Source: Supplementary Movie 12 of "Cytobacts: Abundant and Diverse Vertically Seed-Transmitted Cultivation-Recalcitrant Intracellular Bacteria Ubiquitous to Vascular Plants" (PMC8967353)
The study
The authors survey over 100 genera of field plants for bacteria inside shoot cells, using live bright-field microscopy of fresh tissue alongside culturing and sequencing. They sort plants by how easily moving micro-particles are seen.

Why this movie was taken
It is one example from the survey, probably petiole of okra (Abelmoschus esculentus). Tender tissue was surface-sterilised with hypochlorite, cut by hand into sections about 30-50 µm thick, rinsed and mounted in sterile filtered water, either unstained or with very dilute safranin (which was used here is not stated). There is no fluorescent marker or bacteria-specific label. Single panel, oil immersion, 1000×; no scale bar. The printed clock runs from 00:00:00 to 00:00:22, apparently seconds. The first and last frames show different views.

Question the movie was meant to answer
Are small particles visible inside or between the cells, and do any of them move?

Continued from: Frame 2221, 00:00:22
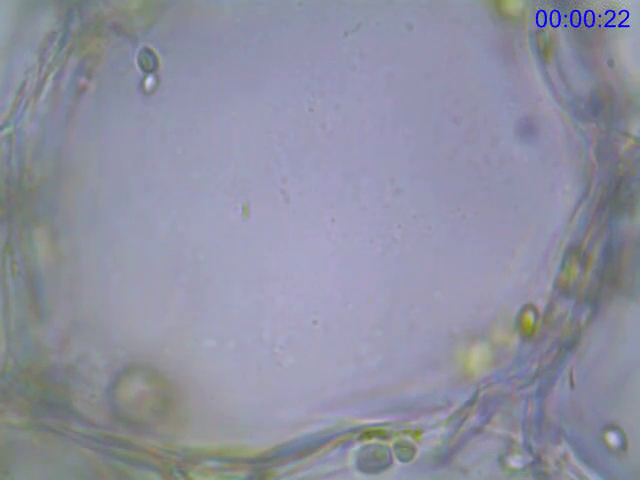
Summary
This is parenchyma, probably okra petiole. In such cells, a large vacuole usually confines cytoplasm and organelles to a thin layer beside the wall, where actin and myosin can stream them. Here the cells looked largely clear, with chloroplasts, spheres and granules mostly at their edges or on their faces.

From 00:00:00 to 00:00:13, chloroplasts, granules and pigmented scraps in the first cells kept their spacing through focus changes and slide shifts. From 00:00:13 to 00:00:16, the first cell's upper neighbour held a chloroplast cluster, four dark spheres and a granular clump, and the cell beyond it held a slanted rod, all in nearly the same arrangement. From 00:00:16 to 00:00:22, focus passing through that upper cell revealed specks at several depths, which also stayed put.

I saw no streaming, swimming or organelle rupture. Remaining cytoplasm, membrane or wall probably holds the particles. Some plastids look swollen or broken, probably from sectioning, but stillness alone does not show that the cells are dead.

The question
The movie answers partly. Small particles are visible within the cell outlines: granules at 00:00:00 and 00:00:08, a clump, a slanted rod and specks at 00:00:13 to 00:00:16, and scattered specks at 00:00:22. Some may lie on the cut surface. The triangular air spaces showed no distinct particles.

No particle clearly moved independently. The near-steady views around 00:00:07 to 00:00:08, 00:00:12 to 00:00:13 and 00:00:20 to 00:00:22 are the best tests. In them, distinct particles typically shifted by about 2% of a chloroplast's width or less over one to two seconds. In the study's Video 1, which looks like a bacterial suspension, free rods typically moved most of their own length in 1.4 seconds, so similar movement should have been visible here if the scales match. Tiny jitter, especially of the faintest specks, remains possible. Bacterial identity is unanswered: attached bacteria, mitochondria, plastid fragments and debris could look alike.

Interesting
1. Smooth spheres often lie against chlorophyll-bearing material (00:00:00, 00:00:13, 00:00:22). They could be swollen plastids, starch or oil droplets beside chloroplasts, or vesicles. I am confident of the association, not the identity; brightening and darkening with focus cannot decide, because chloroplasts here do the same. Iodine, a neutral-lipid dye and chlorophyll autofluorescence would help separate these, and mounting in isotonic medium would test swelling.

2. Bacterium-sized particles show no visible wandering in apparently watery cells. Adhesion or remaining cytoplasm is likely; mucilage, abundant in okra, is a guess. In cultured grape cells, some cells also lacked active particles, and gentle pressure on the cover glass could set particles moving (PMC7912260). I am fairly sure they are restrained. Fixed-focus, high-speed tracking beside tracer beads, with a membrane dye and a mucilage stain, would test this.

3. Small pigmented fragments sit apart from intact chloroplasts (00:00:09, 00:00:22), and two rod-like bodies that could be mistaken for bacteria carry the same tint (00:00:12, 00:00:22). They may come from chloroplasts broken by cutting, or be small plastids or natural breakdown products. I favour cutting damage, with low confidence. Autofluorescence imaging of uncut tissue, compared with fresh sections over time, would distinguish pre-existing bodies from cutting damage.

